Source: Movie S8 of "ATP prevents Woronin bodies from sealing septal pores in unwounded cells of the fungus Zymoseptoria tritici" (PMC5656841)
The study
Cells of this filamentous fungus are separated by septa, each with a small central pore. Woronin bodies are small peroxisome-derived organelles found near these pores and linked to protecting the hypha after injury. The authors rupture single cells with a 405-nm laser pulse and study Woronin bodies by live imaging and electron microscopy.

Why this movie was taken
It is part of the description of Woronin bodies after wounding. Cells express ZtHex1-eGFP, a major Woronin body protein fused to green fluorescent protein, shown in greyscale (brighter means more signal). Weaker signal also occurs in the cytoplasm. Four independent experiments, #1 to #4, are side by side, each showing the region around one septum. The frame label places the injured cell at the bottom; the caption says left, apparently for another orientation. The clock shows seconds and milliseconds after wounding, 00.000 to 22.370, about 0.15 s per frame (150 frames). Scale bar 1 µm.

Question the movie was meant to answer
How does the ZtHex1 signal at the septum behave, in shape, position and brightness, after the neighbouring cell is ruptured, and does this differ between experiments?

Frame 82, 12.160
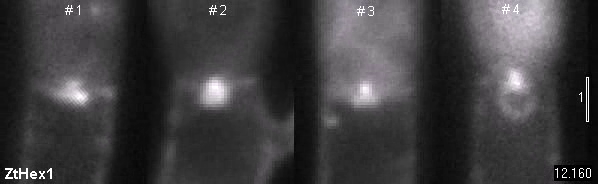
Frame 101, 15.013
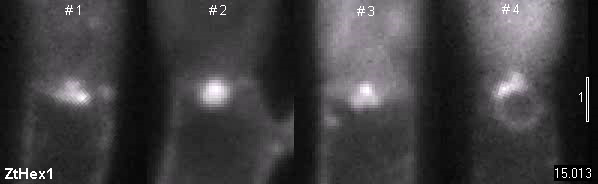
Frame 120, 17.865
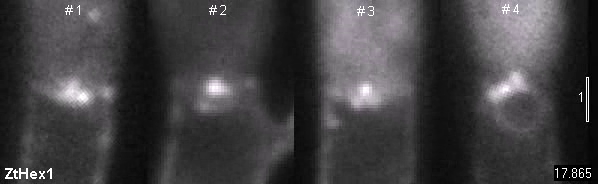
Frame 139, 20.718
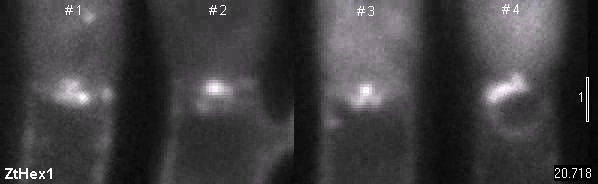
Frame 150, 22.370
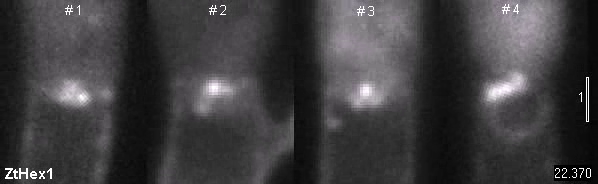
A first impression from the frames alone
A hollow balloon grows at the wounded septum but its lumen holds little ZtHex1, suggesting a leak that passes fluid and holds back protein. Seen: a ring appears beneath the focus at about 10 s and widens from roughly 0.6 to 1.25 µm while touching the ZtHex1 focus. Its centre is never brighter than the drained cell around it and is much darker than the survivor's cytoplasm. Established: the survivor's turgor can drive cytoplasm through an unplugged pore, and the soluble ZtHex1-eGFP there should travel with it. Inference: if the survivor feeds the balloon, the leak excludes most soluble ZtHex1, as if the Woronin body plug were a sieve that passes water and small solutes. Other explanations are vacuolar fluid squeezed through, a resealed vesicle swelling osmotically, or ZtHex1 in complexes too large to enter. The earlier notes recorded the dim lumen but did not consider a size-selective plug.

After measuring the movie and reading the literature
Hollow membrane balloon swells at wounded fungal septum
After one fungal cell is burst, a membrane bubble lined with Woronin body protein can swell from the plugged pore into the dead cell; in the one bubble where this could be measured the inside held little of that protein, but no test here shows whether the plug filters protein out or the bubble is sealed and takes up water.

First, what is missing. To claim that the plug filters protein, one needs inert proteins of graded size, a small dye, a vacuole marker, changed osmolarity and a hex1 mutant. None was imaged with a balloon, and these files cannot supply them. The cytoplasmic GFP movie shows no balloon at its three septa. The sieve is untested.

What is seen is sound. When a hyphal cell is burst, its living neighbour stays pressurised and a Woronin body plugs the pore. In panel #4 a ring of ZtHex1 signal then grows into the dead cell, with its rim 0.44 µm below the focus at 11.1 s and 1.11 µm at the end. Balloons occur at 3 of 16 septa in the six movies viewed; two are resolved rings.

The dark centre of #4 is real. In a widefield simulation, a balloon filled to the survivor's concentration would be brighter in the middle than at its rim; the movie shows the reverse. Fits put the lumen at 0 to 24% of the survivor's concentration, although they are imperfect. Against the first reader, the lumen is not always as dim as the drained cell: it is brighter early and slightly so late. This comparison holds in 1 of 3 balloons. In s010 and #2 the survivors are dimmer than the balloon, so they neither support nor test exclusion.

The label total adds something. In #4 it rises until about 13 s, then stays level while volume grows about 2.6-fold to 19 s. In s010 it levels after 9.2 s while volume grows 31%, but the last point rises again; in #2 the sac condenses and gives no test. Light from the bright focus contaminates these totals. ZtHex1 thus reaches the balloon early, and later swelling brings little more. A sealed sac taking up water, a protein-excluding leak, or capture of ZtHex1 by membrane would each do this.

The source paper reports the balloons, shows hollow ones in Figure 2h-j, assigns them to resealed plasma membrane stretched by the pressure difference, and calls the ZtHex1 a lining. Figure 1d shows a small pale bleb at a plugged pore. The text does not measure the lumen or say what fills it. Searches of openly licensed titles and abstracts found no size-selective Woronin plug.

The observation is essentially published. What remains new is a bound on lumen protein from one balloon and a levelling label total, clear in one balloon and weak in another. I put the sieve at about one in six.

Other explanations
1. Size-selective leak through the plug (about 18%). For: ZtHex1-poor lumen beside a full survivor in 1 of 3 balloons. Against: not repeated; ZtHex1 reaches the balloon early in #4 and s010; no second protein or dye. Rough estimate from textbook flow (inference): an open 41 nm pore would pass hundreds of µm3/s, against about 0.1 or less here, so flow is restricted, but membrane water uptake could also give this rate.
2. ZtHex1 is not a soluble tracer: captured by membrane or in large complexes (about 22%). For: it lines the sac, and plasma membrane after ATP depletion. Against: lumen stays low after label stops rising.
3. Vacuolar fluid or membrane (about 12%). For: dark vacuole-like bodies about 1 µm wide near some septa. Against: Sso1 ring in s010; vacuoles are electron-dense in Figure 1a while the EM balloon is pale; no marker.
4. Optical illusion (about 4%). For: widefield haze. Against: simulation and fits, Sso1 ring, EM.
5. Dead-cell or Woronin body membrane swelling independently (about 4%). For: two foci merge just before growth; the Figure 2j legend favours organelle shape change. Against: Sso1 ring.

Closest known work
Nearest: PMC5656841 (source, opened). Same: hollow ZtHex1-lined balloon, Sso1 membrane, pressure explanation. What is left as new: a bound on lumen ZtHex1 (0-24% of the survivor, one balloon) and a label total that levels off while volume rises. PMC5745230 (opened at keywords): same group's review; Woronin bodies resist a high pressure gradient; no balloon passage returned. PMC5519613 (opened at keywords): Aspergillus plugging stops bulk mixing but selective transport via transporters continues; not filtration into a balloon. PMC10023807 (opened at keywords): plugging may still require plasma membrane resealing; no balloon returned. PMC2694278 (opened at keywords): only references matched. PMC5345055, PMC2690989, PMC7762394: abstracts only.

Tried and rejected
Automatic circle fit: locked onto the focus and used a wrong scale; discarded. Shell-plus-fill fit: jumps at f106 and omits front and back shell light; its early positive fill was not used. #2 and s010 as exclusion tests: survivors are dim and blur dominates; s010 fits before the ring appears are meaningless. #2 as a plateau test: region signal rises to about 53k by 11-13 s and 58.7k at the end, but the sac condenses instead of steadily growing (lower edge y115 at 10.2 s, y108 at 13.3 s, y115 at the end), so it is not comparable. s004 cytoplasmic GFP as tracer: 0 of 3 septa show a balloon, uninformative. Near-linear volume growth (R2 0.98) as proof of a leak: rejected, since osmotic entry fits too.

